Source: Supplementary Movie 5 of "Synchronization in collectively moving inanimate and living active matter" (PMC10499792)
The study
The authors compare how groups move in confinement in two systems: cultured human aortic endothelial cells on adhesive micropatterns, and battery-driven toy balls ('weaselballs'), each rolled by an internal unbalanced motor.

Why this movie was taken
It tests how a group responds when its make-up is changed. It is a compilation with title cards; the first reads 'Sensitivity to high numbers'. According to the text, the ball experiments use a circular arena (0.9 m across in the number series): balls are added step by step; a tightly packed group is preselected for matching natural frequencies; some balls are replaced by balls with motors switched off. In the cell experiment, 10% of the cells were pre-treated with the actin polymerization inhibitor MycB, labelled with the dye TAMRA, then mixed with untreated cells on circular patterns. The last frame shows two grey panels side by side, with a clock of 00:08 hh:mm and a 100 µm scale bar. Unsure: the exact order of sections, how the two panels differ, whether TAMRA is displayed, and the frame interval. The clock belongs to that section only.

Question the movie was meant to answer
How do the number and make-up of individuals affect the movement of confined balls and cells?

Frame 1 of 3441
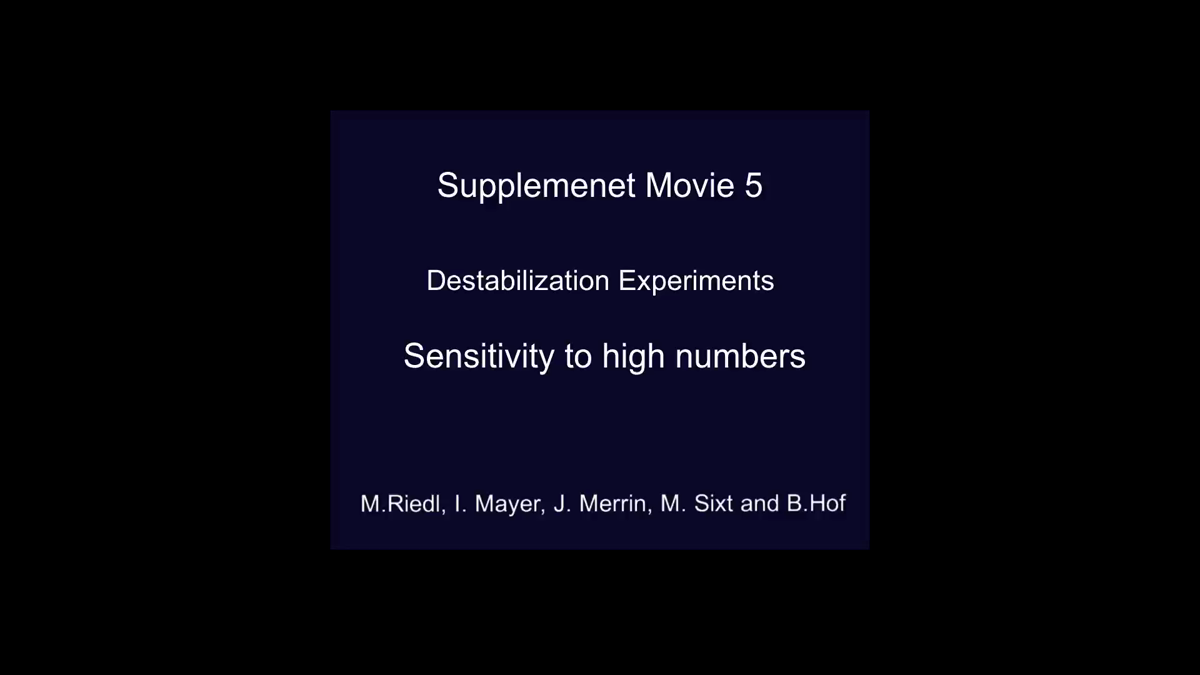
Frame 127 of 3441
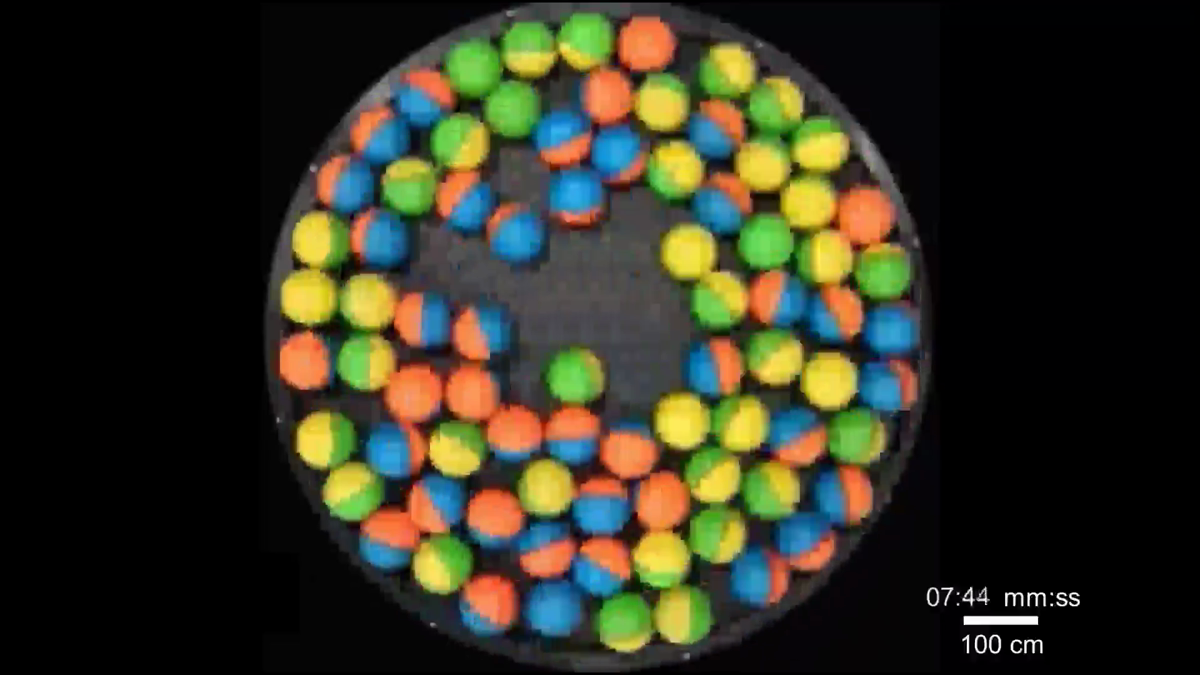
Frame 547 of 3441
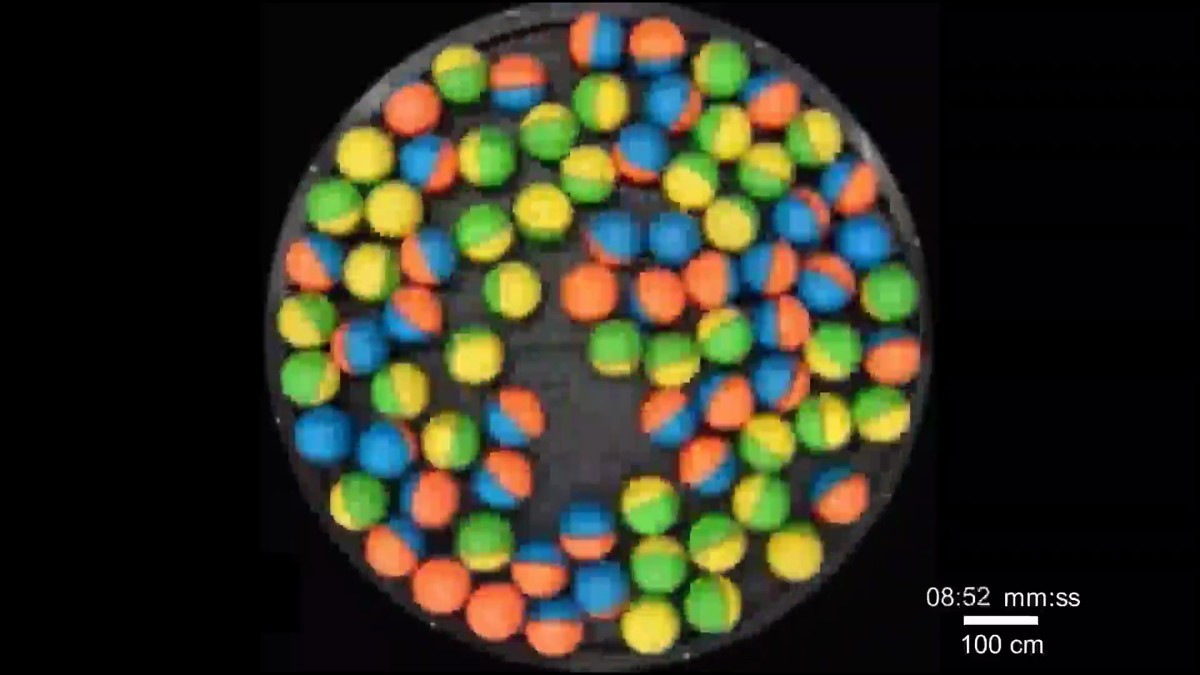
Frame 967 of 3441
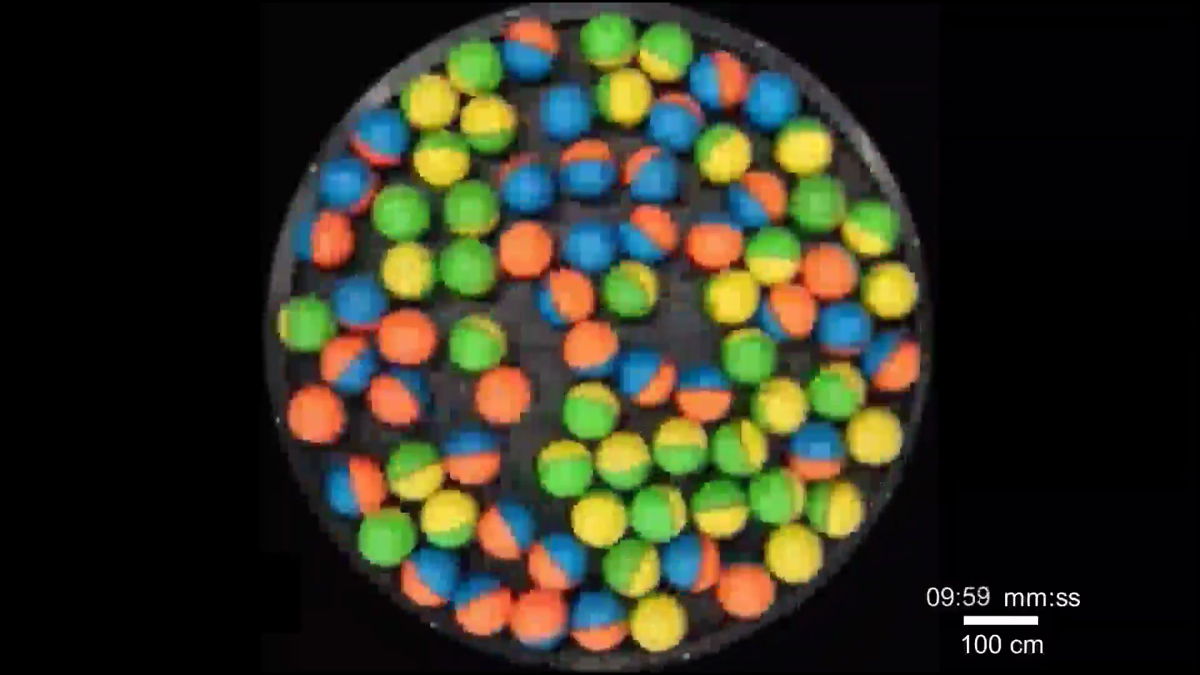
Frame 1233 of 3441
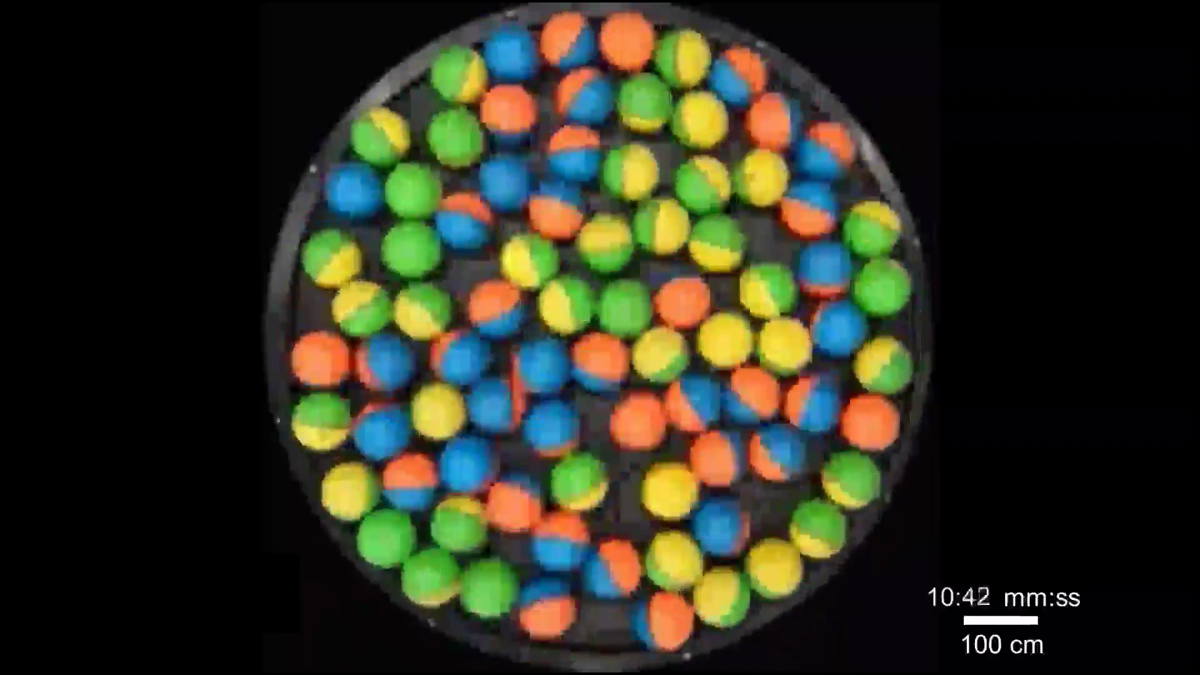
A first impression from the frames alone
Seven packed balls rock without net turning for 22 seconds, then switch into sustained fast rotation. Seen, from the notes: the outer six swing back and forth, then rotate counterclockwise at over 200° per second to the end of the section, with no visible change in number or arena. Inference: this could be phase-locking of the unbalanced motors, since a rocking ring needs the six pushes to agree in direction; the matched natural frequencies described for a packed group would favour it. A chance escape from a geometric jam is an alternative.

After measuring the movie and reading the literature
Packed balls circle before their shells align
In one clip, seven motorized balls packed in a small dish rocked in place for 22 seconds and then abruptly circled together, and the tilts of their painted shells fell into step only a few seconds after the circling began; what set it off is not known.

What cannot be tested comes first. The motors inside the balls are not visible, the seven-ball run was filmed once, and there is no mismatched seven-ball control. The cause of the switch therefore stays open.

The clip shows seven motor-driven balls in a dish so small that six form a ring around one. It is the paper's evidence that balls with matched frequencies can circle together even when almost fully packed.

The switch is real, in one of one event. The outer balls' colour order has no rotational symmetry and was kept in all 78 kept frames, so the ring can be followed. For 22 s it wandered over about 105 degrees and ended 21 degrees from its start; it then turned 1847 degrees counter-clockwise in 8.8 s, exceeding 200 degrees/s from about 25 s. Gaps and ring radius hardly differed before and after. During the wait all six balls moved the same way in only 39% of steps, so they mostly pushed against each other.

The painted halves show each shell's tilt, and agreement within a frame does not depend on the coarse sampling. Alignment of the six outer shells stayed at the random level through the wait and in the first 3 s of turning, then rose from about 0.55 to 0.76, with shared tilting far beyond chance. It first passed its earlier range between 23.2 and 28.8 s, depending on smoothing and on which ball was left out. In this event shell alignment was late.

That does not make synchrony late in general. In the paper's own three-ball plot, frequency agreement rises before angular speed peaks, although the balls are already turning. In Movie 4 I found in-step motion mostly inside fast rotation, but the delay ran from zero to over 13 s with the thresholds, and at the strictest speed cut up to three episodes began outside it.

The interpretation is partly supported: alignment does belong to the fast state, and the paper shows motor locking in ordered periods, but no earlier rise is visible here. A chance net push that starts the ring, with rolling then aligning the shells, is my inference. The centre ball's vertical pole just before the switch is one post hoc coincidence.

The nearest known paper is the source itself. What remains as new is the seven-ball time course and the late shell alignment, in one event. Transparent balls in this packed dish over repeated starts, with motor phase measured at full frame rate, would decide: locking before rotation would refute the reading. Interest is low to modest.

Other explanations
(1) Motors lock first, then the ring turns (first reader; close to the paper). For: Fig. 3e order of events; motors lock in frequency and phase in ordered periods (Fig. 4); the late speed oscillation peaks at 0.71/s, possibly an alias of 1.79/s, near the paper's range (inference). Against: no clear rise in shell alignment before onset; but shells are not motors. 0.4. (2) Release by visible loosening of a jam. Against: gap and ring radius nearly unchanged, colour order kept. 0.1. A chance escape without loosening is the best explanation's own trigger, untested; about 0.4. (3) Centre ball as trigger: its pole was vertical for five consecutive samples at 20.4-22.0 s, against a previous longest of two, and again from 26.8 s. A vertical axis might let it spin like a hub (inference). Against: it left that posture at 22.8-26 s while the ring sped up. One post hoc coincidence; up to 0.2 as a contributor to either route. (4) Editing or aliasing artefact: <0.03. (5) Outside nudge or changing motors: none seen in frames viewed; 0.05.

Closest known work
PMC10499792 (opened): nearest. Same system, same claim that matched packed balls reach order, and a time course of locking and speed for three balls. New here: only the seven-ball time course and the late shell alignment in one event. PMC4686989 (opened, passages): modelled confined cells rotate steadily after a transient, with polarization aligning to velocity; similar delayed onset and motion-alignment feedback, but cells in a model without oscillator phase. PMC9941214, PMC12690114 (swarmalators) and PMC8850453 (pedestrian vortex): abstracts seen in search only, not opened; different systems.

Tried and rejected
Against my reading: (a) Fig. 3e, locking before speed-up. (b) Movie 4 first comparison: tilt spread no different in fast and slow rotation (0.222 against 0.233); it was lower only in in-step windows (0.14 against 0.26). (c) Movie 4 threshold sweep (27 settings): 2-6 in-step episodes, lag from fast start from 0 to over 13 s. With a 100 or 150 degrees/s cut every episode began inside a fast run, with lag 0 in a few; with 200 degrees/s up to three episodes began outside one. So my earlier '0% in slower rotation' holds for one setting only. (d) Slight late pre-onset rise when ball 4 is left out. (e) Shared direction of the outer balls after the switch was not used as locking, because a nearly full ring forces it. (f) Radial pole alignment did not predict onset. (g) First ball fit with wrong radius discarded. Literature searches found nothing closer.

